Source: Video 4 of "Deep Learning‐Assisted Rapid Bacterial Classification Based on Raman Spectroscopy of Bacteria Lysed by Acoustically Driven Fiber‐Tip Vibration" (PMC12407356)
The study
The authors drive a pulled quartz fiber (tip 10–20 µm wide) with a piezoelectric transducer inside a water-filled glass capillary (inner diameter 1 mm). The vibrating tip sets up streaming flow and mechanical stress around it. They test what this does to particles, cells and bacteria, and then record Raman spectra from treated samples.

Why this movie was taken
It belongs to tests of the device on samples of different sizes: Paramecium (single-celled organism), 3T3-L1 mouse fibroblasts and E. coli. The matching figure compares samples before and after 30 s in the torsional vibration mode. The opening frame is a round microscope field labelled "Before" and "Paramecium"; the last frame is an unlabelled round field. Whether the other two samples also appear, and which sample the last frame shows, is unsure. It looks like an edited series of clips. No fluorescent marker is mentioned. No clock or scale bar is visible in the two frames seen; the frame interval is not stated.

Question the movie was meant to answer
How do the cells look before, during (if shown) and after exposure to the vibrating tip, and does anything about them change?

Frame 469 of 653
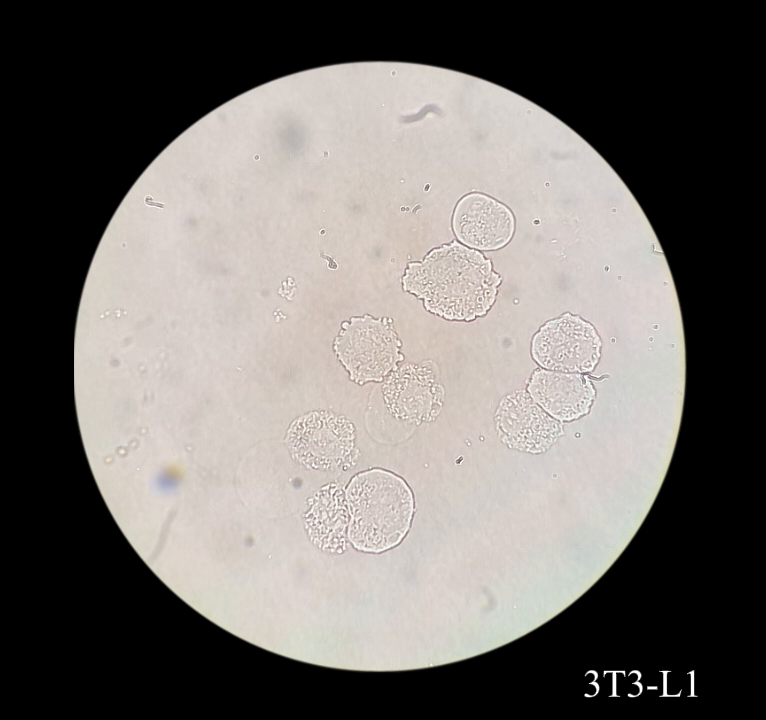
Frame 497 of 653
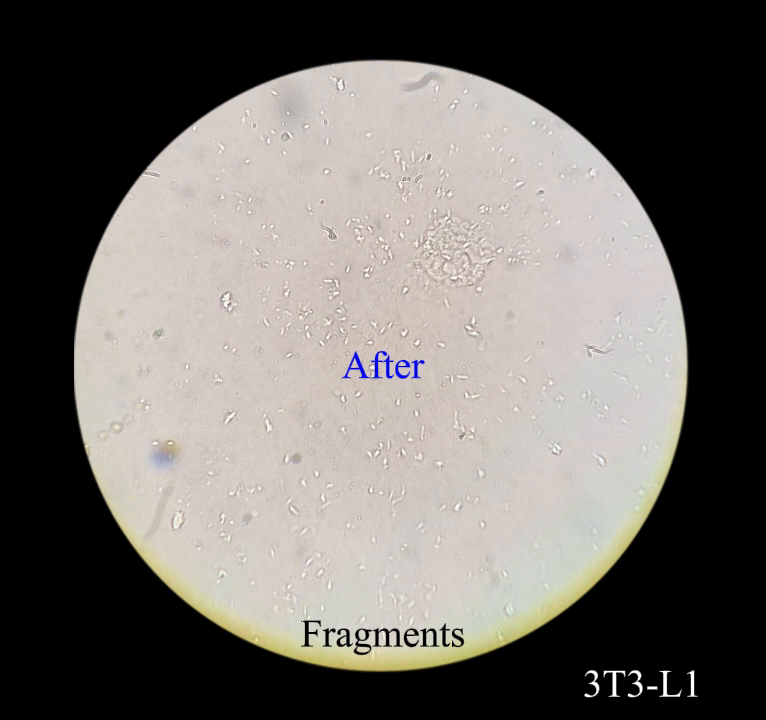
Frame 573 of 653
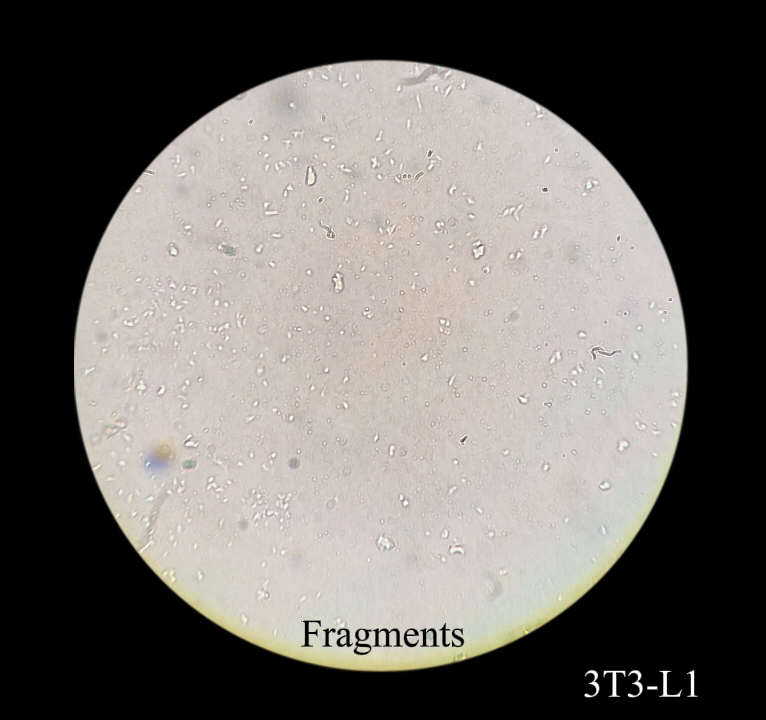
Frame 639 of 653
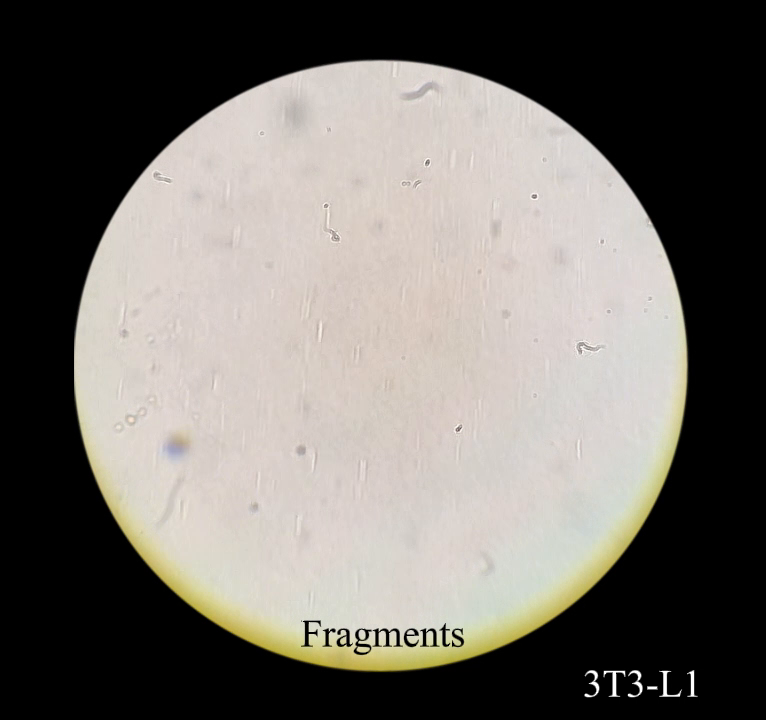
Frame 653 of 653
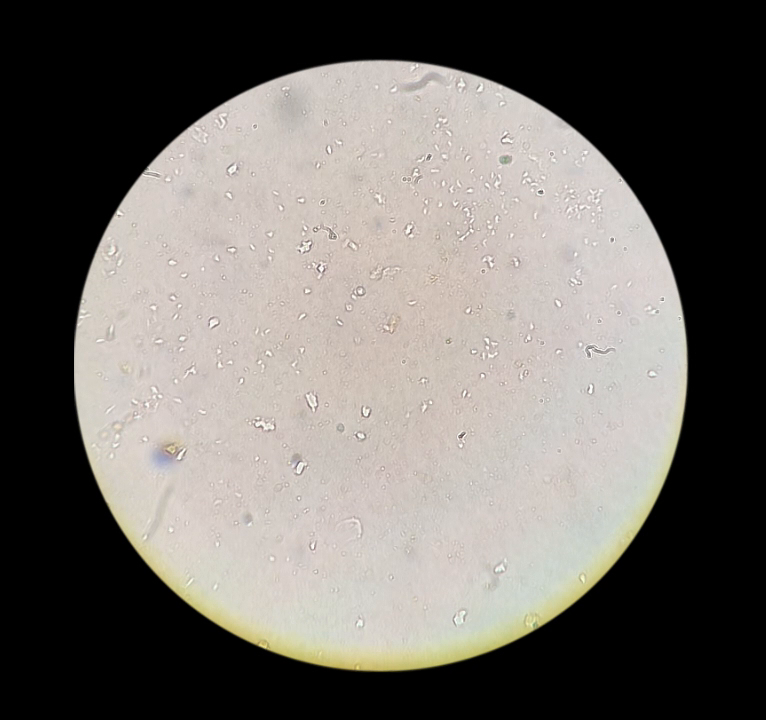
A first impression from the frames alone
Abundant rod-like pieces resemble bacteria rather than random cell scraps. Seen: many pieces are short, similarly sized rods, about 2 µm by the notes' scale, and far more abundant than in the matching untreated view. Known: free membrane tends to close into spheres, whereas bacilli keep rod shapes; background says the same study used E. coli. Inference: some pieces may be bacteria introduced with the fibre, capillary or medium, so not all labelled fragments need come from fibroblasts. Cytoskeletal scraps or crystals remain possible.

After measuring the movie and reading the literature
Rod-like specks among "cell fragments" remain unidentified
After mouse cells were treated with a vibrating glass tip, one slide showed many tiny bright specks, about a quarter of them straight rods of bacterial size, but round and angular pieces lie among them and the movie cannot show whether any are bacteria.

No test that could identify the specks is available: no bacterial stain, culture, fibroblast label, cell-free run or polarised light. What follows is shape, number and position, from one treated preparation.

When mouse fibroblasts are exposed to the vibrating tip, the movie swaps large, round, granular cells for a field of bright specks labelled "Fragments". The first reader saw many short, similar rods and asked whether they are bacteria.

The specks are real and much commoner after treatment. Outside the cells, the untreated close-up holds 2-4 in about 12,000 µm²; three treated frames hold 145-271 in about 16,000 µm². Some are straight rods, about 2-4 µm long by eye, which is bacterial size.

But rods are a minority. In two fields without clear overlap, 140 of 514 specks are parallel-sided (27%), and the same rule gives 17 of 155 (11%) on an untreated frame. The rest are round, teardrop, triangular, Y-shaped or coarse and angular. The apparent similarity in length does not help: elongated features of untreated frames show nearly the same length spread, so optics and selection largely set it. Rods are most frequent early in the scan.

No speck is seen moving on its own. Specks follow the stage as one sheet, with median residuals of 0.05-0.14 px, and the tracker recovers 40 of 40 injected shifts. They are probably stuck; the frame interval is unknown. This removes swimming as evidence but leaves dead or attached bacteria possible.

One cell-sized remnant is packed with similar pieces, and specks thin out away from it, from 23.5 to 10.3 per 1000 µm². I infer a broken fibroblast shedding them; bacteria gathered on a remnant, or weaker detection near the field edge, could look alike. The bright area per field is below one cell's cross-section, so cells could supply it all. I put fibroblast debris at about 55%, bacteria 25%, splinters or crystals 15% and image artefact 5%.

The paper shows this lysate in Fig. 4B and discusses neither shape nor origin; Figs 1 and 3 do not show it, and the Fig. S5 image could not be opened. No cleaning step or cell-free run was found in passages read. None of three other movies shows this lysate. The nearest opened paper reports that mechanically lysed cells leave debris and debris-coated nuclei (PMC6680784); only the rod-like look is extra here. This is a caution about labelling, not a biological result.

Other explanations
1) Bacteria carried over in fibre, capillary, tubing or medium, about 25%. For: size and straight rod shape fit a bacillus; nearly absent before; the study ran bacteria through this kind of device, and no cleaning step or cell-free control was found in passages read. Against: 374 of 514 specks are not parallel-sided rods; the narrow length spread is matched by untreated cell texture; no swimming or wobble, though dead or stuck bacteria would also be still. 
2) Glass or quartz splinters, or salt or other crystals, about 15%. For: flat ends, triangles, coarse angular bright pieces, a few coloured grains; quartz tip in a glass capillary. Against: most small pieces have soft outlines; no polarised light or tip-damage image to test it. 
3) Focus, compression or sharpening making round specks look rod-like, about 5%. For: width of 0.47-0.51 µm is near the optical limit. Against: rods point in many directions beside round specks in one frame and persist across frames. Mixtures are possible.

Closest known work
Nearest: PMC6680784 (opened in passages): mechanical lysis of fibroblasts and other cells; debris about 25% of cytometry events against 11% in the feed, and membrane fragments clinging to nuclei. Same: mechanically broken cells leave small debris and debris-coated nuclei. Differs: silicon constrictions, no rod shapes described. What is left as new is only that part of the debris here looks rod-like, origin unknown. PMC12407356 (source paper, opened in passages): same material, called fragments, shape not discussed. PMC10415021 (opened in passages): meat-swab debris overlaps bacteria in size; different material, no lysis device. Listing only, not opened: PMC3439989 (microbial contamination of human cell culture), PMC6013701 (rod-like mitochondria).

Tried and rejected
Narrow length spread as a sign of bacteria: rejected, because untreated frames give nearly the same spread under the same rule. A first automatic cell mask covered the whole field; replaced by hand-drawn circles checked by eye. Whole-frame motion was dominated by fixed dirt and cuts; replaced by tracking each speck with an injection control. The first motion script crashed before giving motion numbers. Treating all treated frames as independent fields: rejected, they are largely one connected scan. Marks present before and after treatment were treated as optics dirt. Paramecium 'After' clips: mostly round or irregular pieces; 2 µm rods probably not resolvable there, scale not measured. The mass balance does not choose between sources. Supplement images could not be opened.

